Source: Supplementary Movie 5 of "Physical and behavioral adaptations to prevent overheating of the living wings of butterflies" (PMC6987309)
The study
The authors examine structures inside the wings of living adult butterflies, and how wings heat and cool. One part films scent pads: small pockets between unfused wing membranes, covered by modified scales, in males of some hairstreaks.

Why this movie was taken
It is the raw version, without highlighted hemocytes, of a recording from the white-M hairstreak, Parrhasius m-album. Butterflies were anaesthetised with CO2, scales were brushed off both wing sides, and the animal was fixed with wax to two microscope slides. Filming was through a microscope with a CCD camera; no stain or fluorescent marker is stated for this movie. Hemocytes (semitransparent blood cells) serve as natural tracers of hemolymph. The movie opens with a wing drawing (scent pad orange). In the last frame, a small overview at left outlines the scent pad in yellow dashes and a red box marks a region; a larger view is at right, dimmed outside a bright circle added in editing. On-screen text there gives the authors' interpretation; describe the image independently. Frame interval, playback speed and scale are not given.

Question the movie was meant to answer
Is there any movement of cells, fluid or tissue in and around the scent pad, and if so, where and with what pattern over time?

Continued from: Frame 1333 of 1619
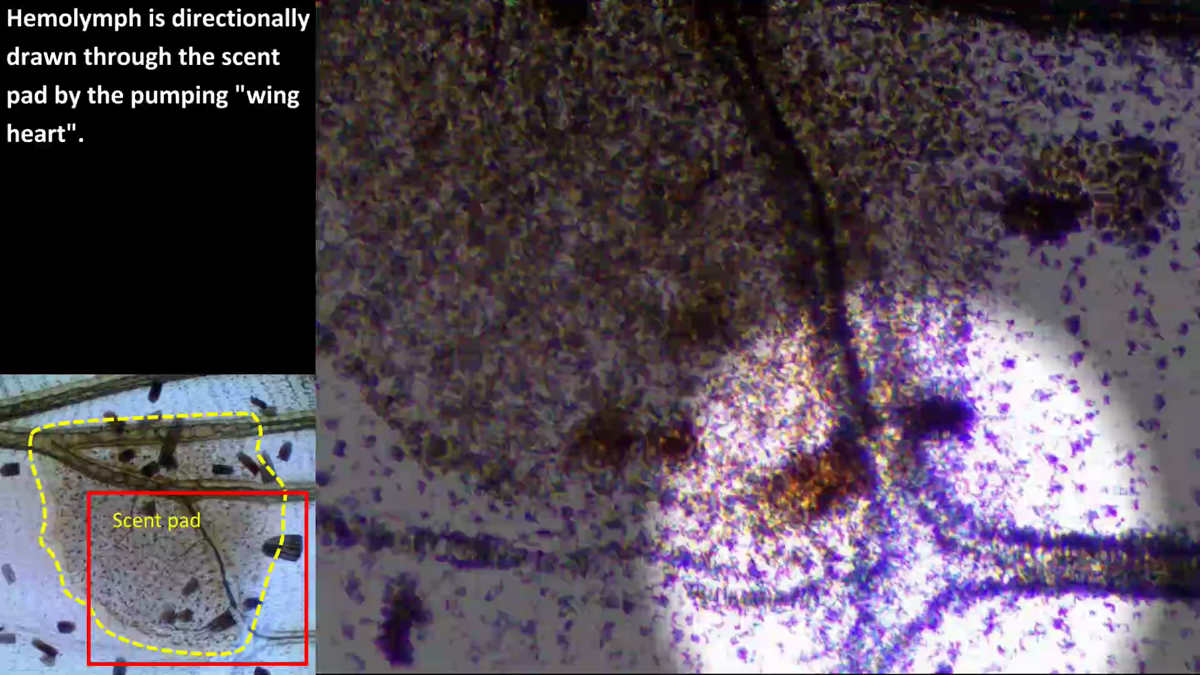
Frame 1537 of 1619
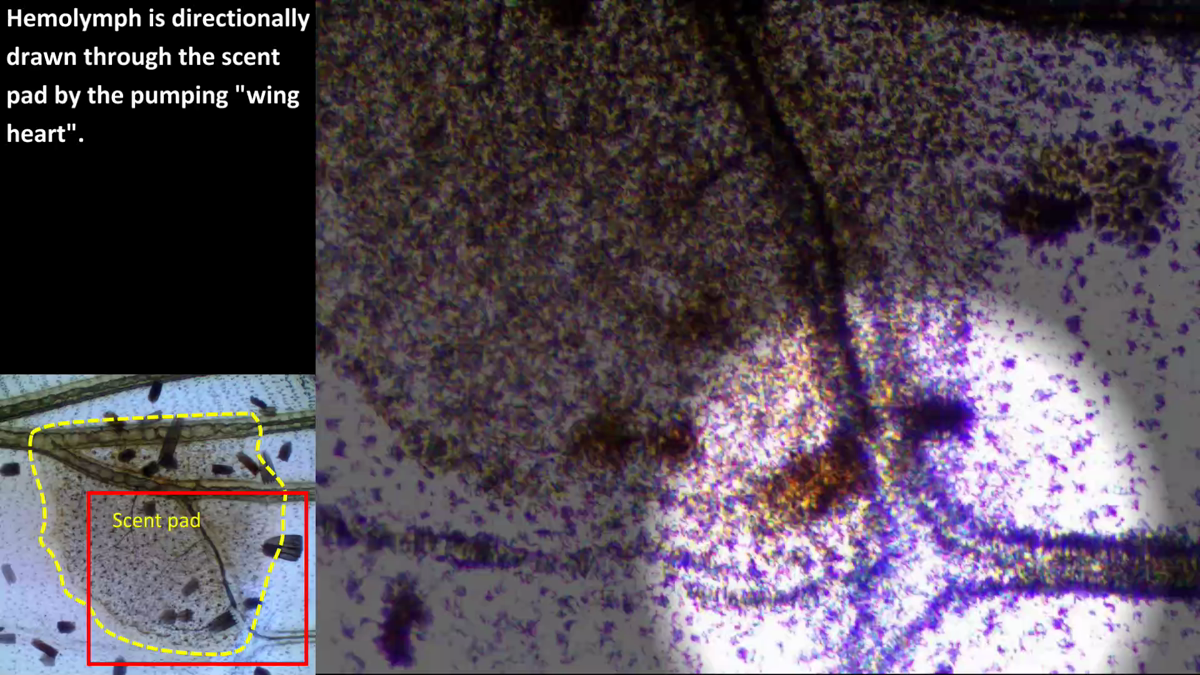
The wing heart at the pad's outer exit beats at least eight times in this interval, about once every 22 to 23 frames, the same pace as before the cut. The grain inside the junction draws together toward its midline and spreads again with each cycle, as expected if the walls contract and relax. The sideways travel is tiny, one or two percent of the junction's width, so much of each stroke may be in depth. The pulsation is strongest in the triangular space between the spreading vein walls and fades within a short distance along the veins and up the trachea. The pad, its margin and the scales do not share it.

Hemocytes run into this pump. In the pale strip on the outer side of the trachea, between two scales, one cell covers roughly the junction's width in about half a beat as it descends toward the junction, and another takes the same course later. This is much faster than the slow drift inside the pad, as a stream narrowing into an outlet should be.

Direction, site and rhythm thus fit the caption's suction-driven flow. They do not prove that this tissue supplies all the drive, because a pulse arriving from elsewhere in the circulation could also move a compliant junction, although its confinement here makes a local pump more likely.

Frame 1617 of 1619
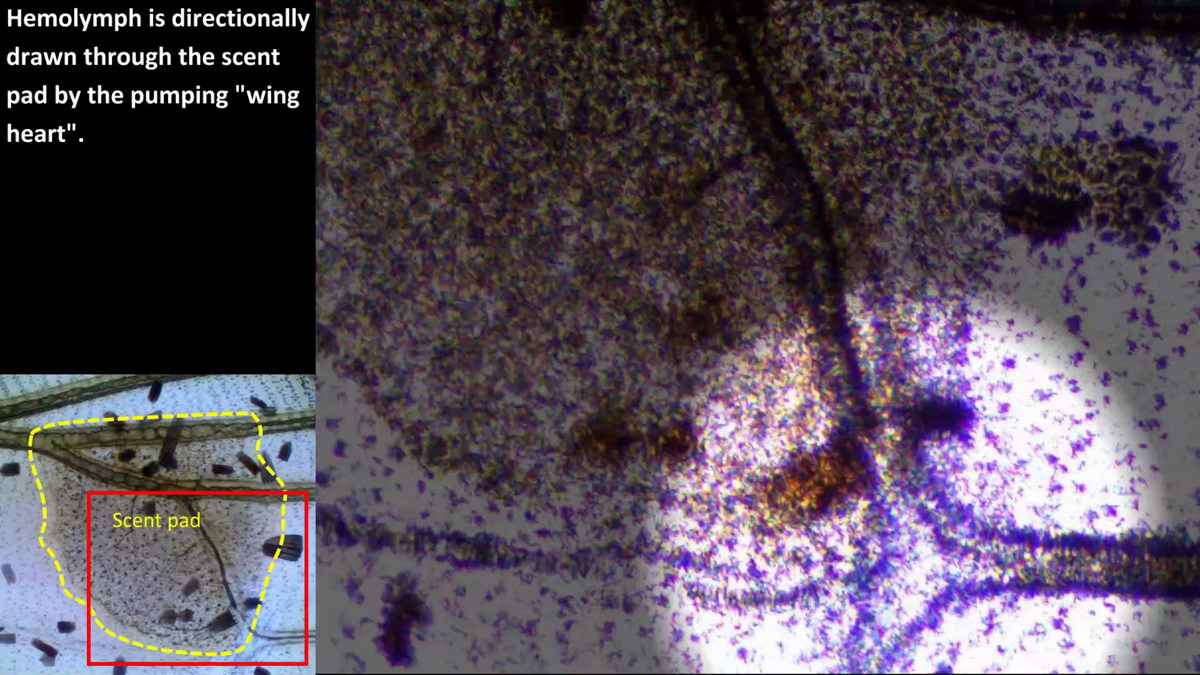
The wing heart goes on beating to the end of the recording, about four more strokes at the same pace, with the junction's texture drawing in and spreading while the trachea, vein walls and pad margin keep their mean positions and widths. The steadiness from the second view to this one suggests a self-paced pump, though the movie alone can't show whether the pacemaker is local.

Taken together, the recording shows a perfused scent pad. Hemocytes move one way across a pocket of stable shape, from the forked veins outward and rearward, some of them funnelled down beside the trachea to a junction that pulses about every 23 frames. A pump at the exit would pull fresh hemolymph over the pad's living cells without having to inflate the pocket, which would suit a thin wing. Tracheal volume change is not needed to explain this, since none is visible.

What remains open is how much of the pull comes from this junction and how much from the thorax, and where the hemolymph goes beyond it. Stopping the junction alone while tracking the cells would separate the two.

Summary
The scent pad is a pocket between unfused wing membranes, whose living tissue would need oxygen and hemolymph. Frames 1 to about 113 show only a drawing placing it where forewing veins branch. In the first recorded view (133–705), hemocytes drift through the pad outward and rearward, from between the forked veins toward the oblique branch, while the clear membrane beside the pad shows none. After an edited cut (705–733), a closer view (733–1317) shows the stream running on toward a vein junction at the pad's outer corner. There the tissue beats about every 23 frames, roughly 25 times, and some cells run down beside a branching trachea toward it. From 1333 editing highlights this junction, which keeps beating at the same pace to the end, while cells run toward it.

Throughout, the pad margin, main veins and tracheae kept their positions and widths, arguing against lasting swelling, collapse or large tracheal volume change. Only the junction and the veins next to it pulse.

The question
Yes. Cells and fluid move through the pad, and tissue moves at its exit. Hemocytes travel one way, outward and rearward, in both views (133–705, 737–1317), converging on the junction at the outer corner; no reversal of the whole stream appears. The clear membrane outside shows no travelling cells. At the junction, tissue draws together and spreads about every 22 to 23 frames (757–1303, 1360–1606), by only one or two percent of its width sideways. The beat is confined to the junction, the lower end of the trachea and the nearest parts of the joining veins. Cell speed carries only a faint ripple of the same period, so the flow in the pad is mostly smooth at this time scale. This supports the caption's directional flow and pumping "wing heart". That the beat causes the flow is likely from its site and direction but not proven, and beats per minute can't be given without the frame interval.

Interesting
1. The pump sits at the pad's exit (737–1617), whereas known wing hearts of other insects lie in the thorax (PMC10036482). A local suction pump could perfuse the pad whatever the rest of the wing is doing. Confidence in a local beat is high, in its driving role moderate. Muscle staining and electron microscopy of the junction, whose fine parallel streaks could be muscle, and cooling or cutting it while tracking hemocytes, would test this.

2. Hemocytes spread across the whole pocket (133–1317) instead of staying in one tube, and the trachea inside the pad lacks the strong paired walls of the outgoing vein. The pad is probably an open sinus that bathes the tissue and smooths the strokes of the pump. Confidence is moderate. Serial sections, micro-CT or injected dye would decide.

3. A trachea sends a fine side branch into the pad (737–941), and other threads enter from the main vein side (133–541). This could mean high oxygen demand, perhaps of the secretory cells known from scent pads (PMC8113907). The branching is fairly certain, the function a guess. Electron microscopy of tracheal endings and local oxygen measurements, comparing pad with ordinary membrane, would test it.

4. Sockets look much denser in the pad than in neighbouring membrane (737–941). Crowded modified scales could increase the surface for pheromone release. The denser speckling is clear; identifying it as sockets is probable. Scanning electron microscopy and socket counts in both sexes would test this.

